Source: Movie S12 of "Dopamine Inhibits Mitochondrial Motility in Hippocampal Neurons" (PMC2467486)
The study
The authors culture hippocampal neurons from E18 rat embryos, label their mitochondria with a fluorescent protein delivered by lentivirus, and film axon segments for two hours before and two hours after adding dopamine, or drugs that activate or block its D1 or D2 receptors.

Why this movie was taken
It is the after-treatment half of a pair (Movie S11 is before), with SCH23390, a D1 receptor antagonist (55 µM). Green is MitoEYFP, marking mitochondria. Neurons were imaged at 17–21 days in vitro, 63× widefield fluorescence, nominally one frame every 30 s. Imaged axon segments were about 50–80 µm long, roughly 100–150 µm from the cell body. The printed clock, apparently h:min:s, runs from 00:00:00 to 01:36:21, although the caption says two hours. The blue lines are not explained; they probably outline the axon segment analysed. There is no scale bar, and which end faces the cell body is not stated.

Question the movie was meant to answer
How do mitochondria in the axon behave, over time, after the D1 receptor antagonist is added?

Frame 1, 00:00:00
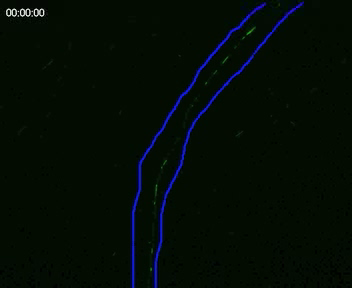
The axon of a mature hippocampal neuron keeps its distant branches and synapses supplied with ATP and buffered for calcium by distributing mitochondria along its length. In neurons generally, kinesin-1, coupled through Miro and TRAK adaptors, carries them along microtubules away from the cell body, dynein brings them back, and anchors such as syntaphilin hold many in place. Most axonal mitochondria are therefore parked at any moment, while a minority run, pause or reverse.

The experiment asks whether D1 signalling sets this balance. D1 receptors typically raise cAMP through Gs, and SCH23390 should remove whatever basal D1 drive exists, so a change in movement would suggest such tone. At 55 µM, far above its nanomolar affinity for D1, off-target actions are also possible.

With the drug presumably already present, MitoEYFP shows separate mitochondria in single file, mostly short rods aligned with the axon, as expected in so thin a process. They are unevenly spaced: several bright rods lie in the upper stretch and others below the bend, with only faint signal between. That stretch may hold few or weakly labelled mitochondria, or lie slightly out of focus. One frame cannot show which organelles are moving, nor whether the drug has acted.

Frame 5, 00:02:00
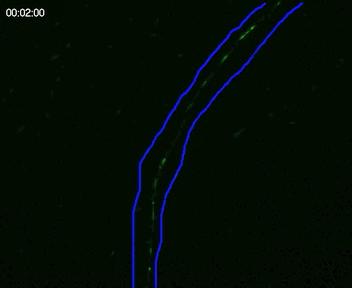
Transport is still running in this axon, at least for one small mitochondrion, while most of its neighbours stay parked. The short rod just below the two bright upper ones leaves its place within the first minute. A signal then brightens in the formerly faint stretch, and about twenty seconds later another appears further along, toward the bend. The simplest reading is one mitochondrion running steadily past a dim, stationary one, which remains visible afterward. If the segment is 50–80 µm long, its speed is roughly 0.1–0.3 µm/s, within the range of motor-driven mitochondria. Focus flicker could mimic some of this, and the run cannot be assigned to kinesin or dynein without knowing where the cell body lies.

The two large upper rods, the one at the bend and the lowest spots hold their positions, consistent with anchoring. Below the bend, signal also extends further down the axon, possibly a short displacement. Two minutes cannot reveal whether D1 blockade changed the balance.

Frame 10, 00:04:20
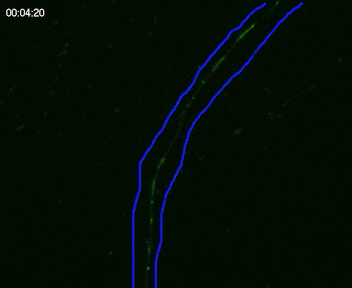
The axon's second upper mitochondrion is lengthening while staying in place. From about 00:03:00 its trailing end barely moves while the end facing the bend creeps forward, so by 00:04:20 the organelle is roughly twice as long, and thinner and dimmer. At the estimated scale this is about 2 µm in two minutes, much slower than the earlier run. Motors are probably pulling one end while the other remains tethered, spreading the MitoEYFP along a stretched matrix. Two overlapping mitochondria sliding apart would look similar. The change builds over successive frames, which sets it apart from the brief blur around 00:03:00.

The earlier runner shows no clear further run: the dim spots in the middle stretch hold nearly still, suggesting it paused or faded from view. The top rod, the bend mitochondrion and the lowest spots stay parked. D1 blockade has therefore not abolished shape change, but long-range transport is sparse here, and a baseline is needed to judge that.

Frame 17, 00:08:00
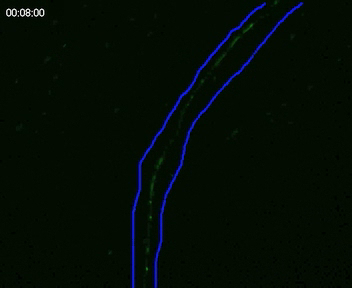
A second small mitochondrion probably runs through the middle stretch, again toward the bend. It first appears just beyond the second upper rod at about 00:05:20, the stretch's stationary spot brightens at 00:06:00 as if it were passing, and it lies close to the bend by 00:07:00. It is then lost against the upper bend mitochondrion, which brightens at 00:07:20, and by 00:08:00 a faint extra signal lies between the two bend mitochondria, so it may be passing them rather than stopping. The steps fit a fairly steady 0.12–0.2 µm/s at the estimated scale, close to the first run, so motors still carry cargo despite D1 blockade. Widely spaced frames leave the identity of these spots uncertain.

The top rod, previously parked, has shortened, and a separate piece now fills much of the gap to the second rod. This slow change could be fission after one end was pulled, or two overlapping mitochondria sliding apart. The runner's origin beside the second rod likewise suggests that its earlier lengthening may have involved a second organelle. The lower mitochondria largely hold position.

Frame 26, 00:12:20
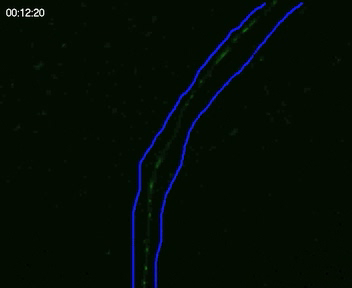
The axon's second small runner probably does not stop at the bend but keeps going in the same direction. A brightening lies between the two bend mitochondria at 00:08:00, on the lower one at 00:08:20, beside the next spot down at 00:09:00, and on the lowest spots in turn by 00:10:00. These steps keep its earlier pace, roughly 0.12–0.19 µm/s over the whole run at the estimated scale, so its motors probably carried it past several parked organelles. Its identity is inferred from brightening as it overlaps them.

A slower cargo moves the same way near the top. The piece that came off the top rod creeps across the gap until it and the second rod look like one thin rod from about 00:09:20. At 00:12:20 much of the gap's MitoEYFP signal has gone, the rod has gained about as much, and a small spot stays behind near the top rod. A mitochondrion sliding over its neighbour explains this better than recoil. Fusion is not excluded, since one matrix label cannot show mixing.

The dim spots in the middle stretch stay parked. A spot newly visible at the lower edge at 00:12:20 may be an arrival. Motors are therefore working at two very different speeds in one axon under SCH23390.

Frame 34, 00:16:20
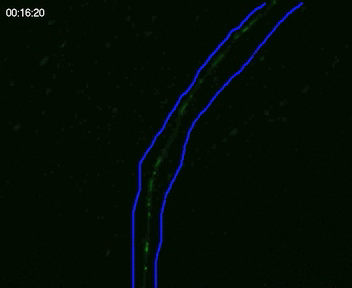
The axon now carries mitochondria in opposite directions at once. Toward the bend, the organelle that had slid over the second rod leaves on the far side: at 00:14:20 the rod is extended there, and by 00:15:00 it is dim again while an elongated mitochondrion lies separately in the middle stretch. The rod loses about the amount of MitoEYFP signal it had gained, so this third runner has probably passed over a parked neighbour and stayed separate from it. It covers the first leg at about 0.1–0.2 µm/s at the estimated scale, then advances past the parked spots more slowly and is still moving at 00:16:20.

From the lower edge, the spot seen at 00:12:20 runs the other way. It passes the lower spots one by one and reaches the lower bend mitochondrion by 00:15:00, at roughly 0.1–0.15 µm/s. At least one more follows and stops at the mitochondrion second from the lower end, which becomes longer and brighter.

Opposing runs in one stretch suggest that direction is set on each organelle, by whichever of kinesin or dynein prevails there. Most larger mitochondria stay parked. Transport persists under SCH23390, but which direction leads to the cell body is unknown.

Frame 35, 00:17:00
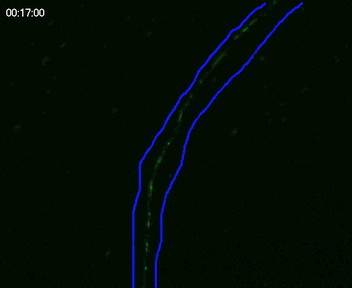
The axon's two opposing streams now approach each other in the middle stretch. The third runner creeps on toward the bend, about 1–2 µm further since 00:16:20 at the estimated scale, which is slow for motor transport and suggests drag from a tether. A compact spot has appeared just before the bend. At 00:16:20 a similar spot lay between the two bend mitochondria, so a small mitochondrion has probably moved some 5–8 µm past the upper bend mitochondrion and away from the bend, at roughly 0.12–0.25 µm/s. It may be the one that arrived from the lower edge and paused at the lower bend mitochondrion.

Below the bend, the same traffic continues. The small spot next to the lower bend mitochondrion has gone, and that mitochondrion is brighter, so the spot probably joined or overlapped it. Another spot has appeared just beyond the next parked one, as the group nearer the lower edge loses signal, which fits a departure from that group toward the bend.

The upper bend mitochondrion and the lowest one stay put. A single interval leaves these identities uncertain, and the upper rods look crisper, so focus may help reveal the small spots.

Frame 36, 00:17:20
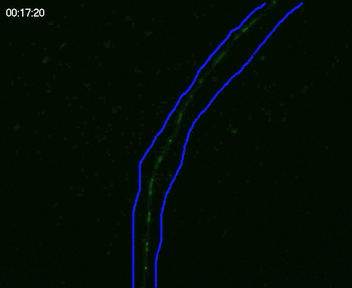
Two small mitochondria below the bend have probably drawn together. The pair of separate spots at 00:17:00 is now one short rod, reaching from the upper spot's place to just short of where the lower one lay. The lower organelle probably moved somewhat under 1 µm toward the bend and touched or overlapped its neighbour. Fusion is possible but unproven, and since this frame is softer, blur may help hide a remaining gap.

The compact spot just before the bend lies about 0.5 µm further from it at the estimated scale, so it is still inching the way it came, much more slowly than in the previous interval. A motor team that has met an obstacle or partly let go could slow in this way. The elongated third runner barely advances, so it may be pausing. The bend mitochondrion looks slightly longer at its lower end, but that needs confirmation. The lowest pair stays parked. Twenty seconds of local jostling says little about D1 blockade.

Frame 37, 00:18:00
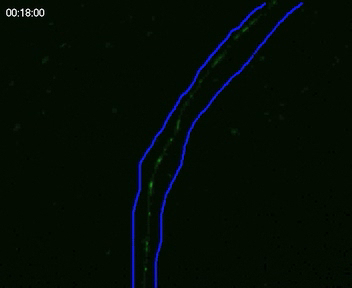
The axon's third runner is still under slow motor pull. The elongated mitochondrion has advanced about 1–1.5 µm toward the bend in 40 seconds, roughly 0.03 µm/s at the estimated scale. My suggestion that it was pausing was probably premature, since slow creeping, as if the motors were working against a tether, fits better. The compact spot just ahead of it has stayed put, so it looks parked.

Below the bend, the short rod formed by two mitochondria is now a single small spot at its upper end. The lower partner has probably separated and left, which argues against stable fusion. It may have run several micrometres to overlap a neighbour, although the rod could also have contracted. No new isolated spot marks its destination.

Mitochondria around the bend keep their places but look more compact and brighter. Sharper focus could explain this, so the lengthening suspected at 00:17:20 is not supported. Movement continues under SCH23390, but its dependence on D1 remains untested here.

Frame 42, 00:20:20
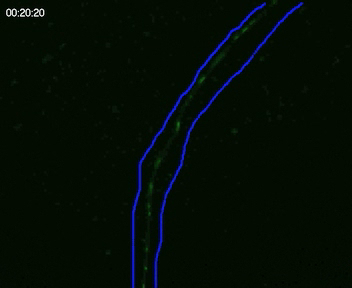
The axon sends small mitochondria from the bend to the far side of the third runner, moving faster than before. The compact spot waits until 00:18:20, while a second signal leaves the upper bend mitochondrion behind it. By 00:19:00 neither is separate and the third runner is brighter and longer. At 00:19:20 two spots lie on the runner's far side, and by 00:20:00 one has reached the parked spot beyond, which is bright and broad by 00:20:20. Two mitochondria have therefore probably slipped past the runner, one behind the other, the first at about 0.11–0.18 µm/s on the estimated scale. The release after a wait suggests that a tether let go or that one motor team gained control.

The third runner has stopped creeping as these organelles pass, consistent with docking.

Below the bend another small mitochondrion follows the same route: a spot lies beyond the parked one at 00:19:00, reaches it at 00:19:20, and is just past it, toward the bend, by 00:20:00. A brighter organelle appears at the lower edge at 00:20:20 and is probably entering. The larger bend mitochondria stay anchored, so small organelles carry most of the traffic under SCH23390.

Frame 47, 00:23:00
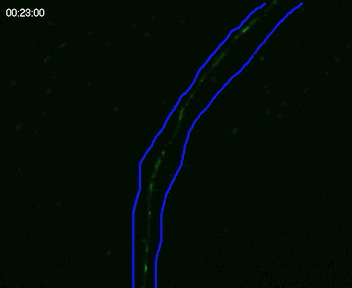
The axon moves cargo toward its upper end, and the third runner now joins that direction. The first of the two small mitochondria that had reached the parked spot leaves after 00:20:20 and crosses the second rod to the top rod by 00:22:00, at about 0.1–0.17 µm/s on the estimated scale. The second creeps until 00:22:00, lies over the second rod at 00:22:20, and is at the top rod by 00:23:00, as the second rod dims again. Brief brightening of each rod in turn suggests passage, not fusion.

The third runner was not docked, as I had suggested. It stretches at 00:22:20, then its bend-facing end follows, a net retreat of 2–3 µm. Such inchworm movement suggests one end is pulled before the other releases. The small mitochondrion from below the bend also passes both bend mitochondria and waits just beyond the upper one at 00:23:00. The organelle entering at the lower edge is a short, bright rod that advances more slowly and overlaps its first neighbour.

Because the large bend mitochondria stay put, stage drift is unlikely. The reversal of one organelle may reflect a switch in its own motors; a late drug effect cannot be inferred from it.

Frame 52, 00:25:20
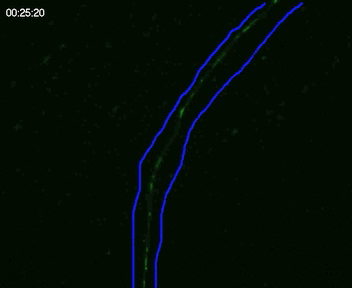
The axon delivers a small mitochondrion out of the upper end of the filmed segment. The second of the pair that crossed the upper rods is beyond the top rod at 00:23:20, further on at 00:24:00, and at the upper edge by 00:24:20. It had come through the middle stretch since about 00:18:20, so a small mitochondrion can travel tens of micrometres under SCH23390, with pauses.

Another repeats the pattern. The spot waiting above the bend stays until 00:24:00, covers about half the distance to the third runner by 00:24:20, and by 00:25:00 is no longer separate, just as the runner's bend-facing end brightens. On the estimated scale this is about 0.1–0.2 µm/s, in the motor-driven range. The added signal is still there at 00:25:20, so the two have probably stopped together. They may only overlap, since earlier mitochondria passed this same place, so fusion is not shown.

At the lower end, the slow bright rod works past its first parked neighbour toward the bend, and a further spot shows at the edge by 00:25:20. The bend mitochondria hold position. Stop-and-go transport thus continues, without showing whether D1 blockade altered it.

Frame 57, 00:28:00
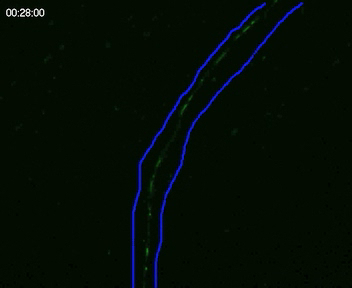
The axon's two mitochondria that had stopped together are sliding or stretching apart, so their pairing was probably temporary. At 00:25:20 the added signal sits at the third runner's bend-facing end. By 00:26:20 it has split into two spots, and by 00:28:00 it is a short rod with a brighter bead beyond it, away from the bend. The near end shifts much less, while signal spreads roughly 2–3 µm at the estimated scale, slower on average than the earlier runs. A small mitochondrion dragged along a tethered neighbour would explain this. Fusion followed by matrix mixing could also spread MitoEYFP, but the persistent beads make it less likely.

The bright rod that entered at the lower edge keeps creeping toward the bend. It moves about 2–3 µm during this interval and by 00:28:00 overlaps the mitochondrion second from the lower end, which therefore looks brighter. At roughly 0.01–0.02 µm/s it is about ten times slower than the small runners, perhaps because a larger organelle meets more anchors. The other spot at the lower edge is no longer visible by 00:26:00. The bend mitochondria and second rod stay anchored. No fast run is clear, so transport at this moment is mostly slow creeping.

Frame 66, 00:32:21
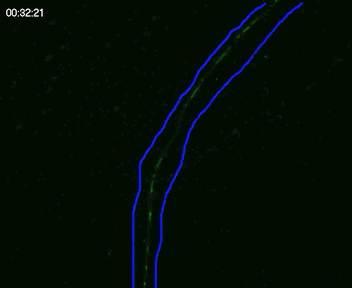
The axon carries two mitochondria further from the bend one after the other, so the pair really was separable and stable fusion is unlikely. The leading bead moves off first: it lies between its old place and the parked spot at 00:29:00, on the parked spot at 00:29:21, on the second rod by 00:31:00, and protrudes beyond that rod by 00:32:21. On average it makes about 0.04–0.06 µm/s on the estimated scale, and each organelle it crosses brightens only while it is there.

The third runner follows in steps. It shifts about 1–2 µm by 00:29:21, stalls until 00:31:00, then gains roughly another 3 µm by 00:32:21, leaving a faint spot behind. Pausing then releasing suggests intermittent anchoring or motor competition, and the spot may be a parked neighbour it had covered.

The bright rod from the lower edge advances the same way. It leaves the mitochondrion second from the lower end and reaches the small parked spot below the bend by 00:32:21, a gain of 5–8 µm at about 0.02–0.03 µm/s. Another bright spot appears at the lower edge. The bend mitochondria and second rod hold position, which excludes drift. Cargo of different sizes therefore moves in one direction at different speeds under SCH23390.

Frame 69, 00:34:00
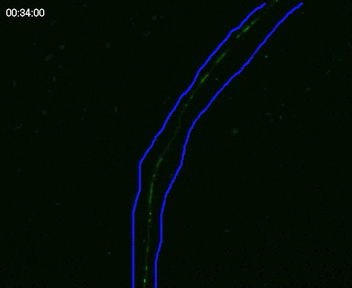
The axon moves two mitochondria away from its lower end at nearly the same time, extending the recent bias toward the upper end. The third runner advances a further 2–4 µm by 00:33:00, roughly 0.06–0.1 µm/s at the estimated scale, then stops over the parked spot where earlier movers also paused. A repeated stopping place could reflect local anchoring or microtubule organisation. Two small spots remain along its path; they lay there before it came, so they are probably parked neighbours it had covered. The bead ahead of it reaches the top rod by 00:33:00.

Just below the bend, the bright rod that has been creeping up from the lower edge overlaps the small parked spot until 00:33:00, moves off it by 00:33:21, and by 00:34:00 abuts the lower bend mitochondrion, which looks about twice as long. The small spot stays behind unchanged, so the rod has passed it without carrying it along. Docking, overlap and fusion with the bend mitochondrion cannot yet be distinguished. The second rod and upper bend mitochondrion stay anchored, arguing against drift, while the shared direction remains uninterpretable without polarity.

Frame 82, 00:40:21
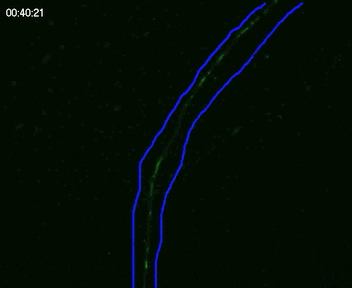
The axon sends another small mitochondrion away from the bend. It brightens the upper bend mitochondrion at 00:36:00, lies in the middle stretch at 00:37:00, crosses the parked spots by 00:38:21, passes over the third runner, and is a separate spot beyond it by 00:40:21. It averages roughly 0.06–0.15 µm/s at the estimated scale, slowing as it goes. The third runner itself stays near its stopping place, consistent with docking.

The bright rod from the lower edge moves on through the bend. It lies on the lower bend mitochondrion at 00:35:00, stretches upward by 00:37:00, and by 00:38:21 the lower mitochondrion has dimmed and the upper one has gained a bright rod. The lower mitochondrion loses roughly what the upper gains and is otherwise unchanged, so the traveller has most likely slid past one anchored organelle to another. Fusion is not needed.

A second bright spot from the lower edge creeps up to the lowest parked one and is no longer separate by about 00:39:21. Near the upper edge, a faint fragment leaves the top rod and moves 2–3 µm further up by 00:38:21. Long-established mitochondria hold position. Motors are thus still busy at 40 minutes, and a D1 effect cannot be inferred from this interval.

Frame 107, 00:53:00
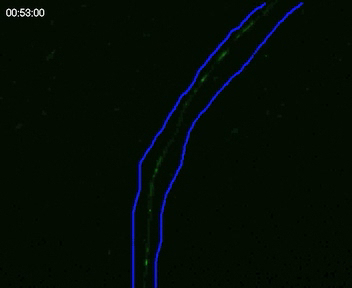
The axon grows quieter, though two small mitochondria still move. One leaves the bend region and crosses the middle stretch from 00:41:00 to 00:43:21 at about 0.05–0.1 µm/s on the estimated scale, then stops at a parked spot. The spot seen there afterwards creeps about 1 µm further from the bend by 00:50:00, as if the arrival tugged on a tethered neighbour.

The other is the small mitochondrion in the gap beyond the third runner. It waits there for ten minutes, then after 00:50:21 slides onto the second rod, reaching the rod's far end by 00:52:00. The gap loses about as much MitoEYFP signal as the rod gains, so the organelle has moved onto the rod and not retracted into the runner. The third runner had reached a thin extension toward it at about 00:44–00:50 but keeps its stopping place, which supports docking.

At the bend, the recently arrived rod shifts 1–2 µm down by about 00:45:00 and then eases back, which makes the line look beaded. A loose tether with competing motors would allow this; fission need not be invoked. The lower mitochondria barely shift. Fewer organelles are now on the move than half an hour earlier, but this alone does not show that D1 blockade slowed them.

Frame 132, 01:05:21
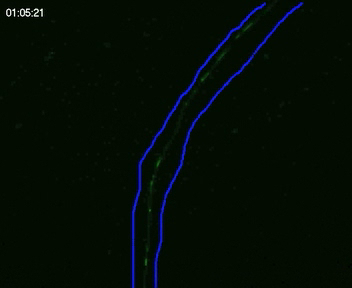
The axon releases one more small mitochondrion, then goes still. The organelle that had slid onto the second rod leaves it at 00:54:00, brightens the top rod at 00:54:21, lies beyond it at 00:55:00, and nears the upper edge at 00:55:21, after which it is gone. It averages about 0.08–0.12 µm/s at the estimated scale, and the second rod loses the signal it had gained. The two had therefore overlapped for only a few minutes and were not fused. Pauses of minutes between such runs fit anchors that let go, or motors that switch on and off.

Afterward no mitochondrion travels. The second rod lengthens slightly toward the third runner, and the third runner, still at its stopping place, becomes a short rod from about 00:58:00, perhaps swinging into line or relaxing along its track. At the bend, the beaded chain shortens to a compact rod at the upper mitochondrion, with a separate spot remaining below, as the traveller there settles against its neighbour. A faint fragment near the upper edge fades.

The dim middle spots and lower mitochondria hold, so anchoring dominates from here. The quiet follows nearly an hour of drug exposure and imaging, and its cause cannot be read from the axon itself.

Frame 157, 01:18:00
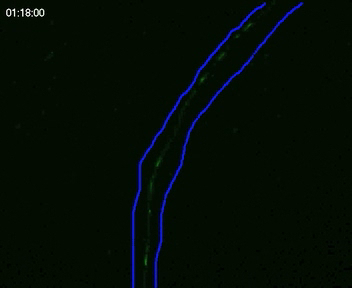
The axon receives one more mitochondrion at its lower end while everything else stays parked. A bright, compact organelle enters at the lower edge at 01:10:00, moves steadily toward the bend, touches the lowest rod by about 01:12:00, and is no longer separate by 01:13:21. At the estimated scale it makes about 0.02–0.04 µm/s, slow compared with the earlier small runners but close to the bright rod that entered in the first half hour. The lowest site is brighter afterward, so the newcomer has probably docked against or over the resident; fusion is possible but not shown. Motors can therefore still move a mitochondrion more than an hour into SCH23390.

The third runner keeps the stopping place it has held for more than forty minutes, and the bend mitochondrion and the small spot below it also hold. Such long residence fits stable anchoring, perhaps through syntaphilin or local actin, although this movie labels neither. The third runner loses its clear rod form from about 01:10:00 and looks more like a spot; contraction is possible, but the signal is also fading overall.

No run crosses the middle stretch. Slow drug action, declining cell health, light exposure and chance could each contribute, so D1 blockade is not shown to be the cause.

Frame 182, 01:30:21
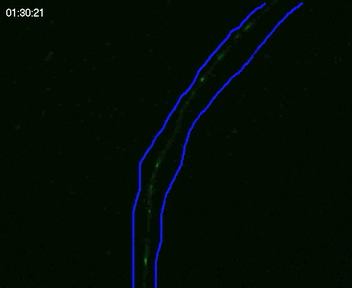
The axon's mitochondria remain parked for another twelve minutes, apart from small changes at the lowest site. The third runner has now kept its stopping place for nearly an hour, and the bend mitochondrion and the small spot below it also hold. A steady tether, rather than a brief pause between runs, best fits such long residence, though the movie does not show what the tether is.

The lowest mitochondrion extends toward the bend and is a longer rod from about 01:22:00 to 01:26:00. At 01:26:21 the extended part loses about 40% of its signal in one step, faint signal appears just beyond it, and a weak spot lies a few micrometres further toward the bend at 01:27:00, then is lost. A small piece, perhaps part of two overlapped organelles, may have separated and moved off; it is too faint to follow, so this is tentative. Contraction of the rod alone would not explain the weak spot.

The third runner is more compact by 01:30:21, and the second rod shows only slight changes in length. Overall MitoEYFP signal has fallen by roughly a quarter since the first half hour, which can make dim ends seem to shorten. General mitochondrial fragmentation is therefore not shown. The quiet persists, and D1 blockade remains only one possible cause.

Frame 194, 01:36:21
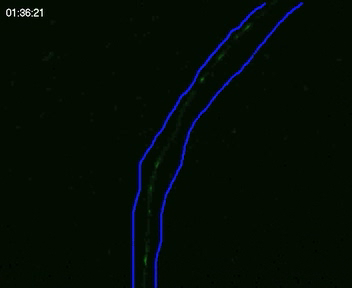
The axon's mitochondria stay parked to the end of the movie. The top rod, the second rod, the third runner, the mitochondria at and below the bend and the lowest rod all keep their places, and their changes in brightness and outline stay within frame-to-frame flicker.

This quiet is well supported. Followed in every frame, no separate spot crosses the dim middle stretch, where the earlier small runners stood out clearly, and the parked organelles remain sharp, so loss of focus does not hide them. Very faint mitochondria or hops of a micrometre could still be missed. Anchoring therefore outweighs motor pull here, and the third runner has been held for about an hour.

Under SCH23390, this axon has gone from frequent runs, at first in both directions and then mostly toward its upper end, to prolonged docking after about 00:55:30, broken clearly only by one slow arrival at 01:10:00. Slow loss of D1 drive could favour docking, but off-target drug action, light exposure or chance remain possible, and one axon cannot separate them.

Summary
The axon supplies distant synapses by balancing mitochondrial motor transport, generally by kinesin and dynein, against anchoring. Here, under SCH23390, small MitoEYFP-labelled mitochondria ran past larger, parked ones. The first likely runs went toward the bend and beyond: one in the first two minutes, one at 00:05:20–00:10:00, and the "third runner", a piece that left the top rod, slid over the second rod and crept to 00:18:00. From 00:12:20 others ran the opposite way, from the lower edge toward the upper end, so both directions overlapped. The third runner reversed at about 00:22:20 and docked below the second rod by 00:33:00. Several small mitochondria crossed the bend and middle stretch upward, some leaving at the upper edge (00:24:20, 00:55:21), while a larger rod crept from the lower edge to the bend (00:20:20–00:38:21). Runs were roughly 0.05–0.2 µm/s and creeping 0.01–0.04 µm/s, using the stated segment length as scale. Neighbours met and usually parted. After 00:55:30 nearly everything stayed docked, except one slow arrival at the lower end (01:10:00–01:13:21) and perhaps a faint piece at 01:26:21.

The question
After the D1 antagonist, mitochondria in this axon kept moving intermittently for about 55 minutes, then became almost stationary. The description is largely answered: 00:00:00–00:18:00 includes runs in both directions, 00:18:20–00:55:21 movement mostly toward the upper end, and 00:55:30–01:36:21 prolonged parking. The before-treatment movie shows the same axon with much the same pattern of parked mitochondria. There, runs in both directions recur, at similar speed, up to the end of about 104 minutes, although its first 20 minutes are quiet too. The late quiet is therefore longer than any quiet spell before the drug. Whether D1 blockade caused it is not answered: this is one axon, imaged for over three hours, and light exposure, declining health or chance remain alternatives. At 55 µM off-target action is likely, since SCH23390 fully blocks GIRK channels at 30 µM in other neurons (PMC4603796). Polarity is unknown, so neither direction can be assigned to kinesin or dynein.

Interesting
1. Opposing runs overlapped at 00:12:20–00:18:00, and the third runner itself reversed. This favours control on each organelle, although the later bias toward the upper end could reflect shared regulation of motors. The reversal is fairly certain, its cause is not. Test many axons of known polarity, imaging tagged TRAK or dynactin.

2. Movers repeatedly paused at one spot below the second rod, where the third runner then stayed for an hour. A synapse, local actin or syntaphilin, which ties axonal mitochondria to microtubules (PMC4930613), could mark a docking site. The long stay is clear, its cause a guess. Test with synaptic markers and syntaphilin knockdown.

3. Mitochondria often overlapped and then separated, as at 00:11:20–00:15:00 and 00:50:21–00:54:00, when the parked rod gained about the signal that its neighbour lost and later gave it back. Passing therefore seems likelier than stable fusion; brief "kiss-and-run" exchange is possible. Photoactivate one partner's matrix and look for transfer, with and without Mfn2 or Opa1 knockdown.

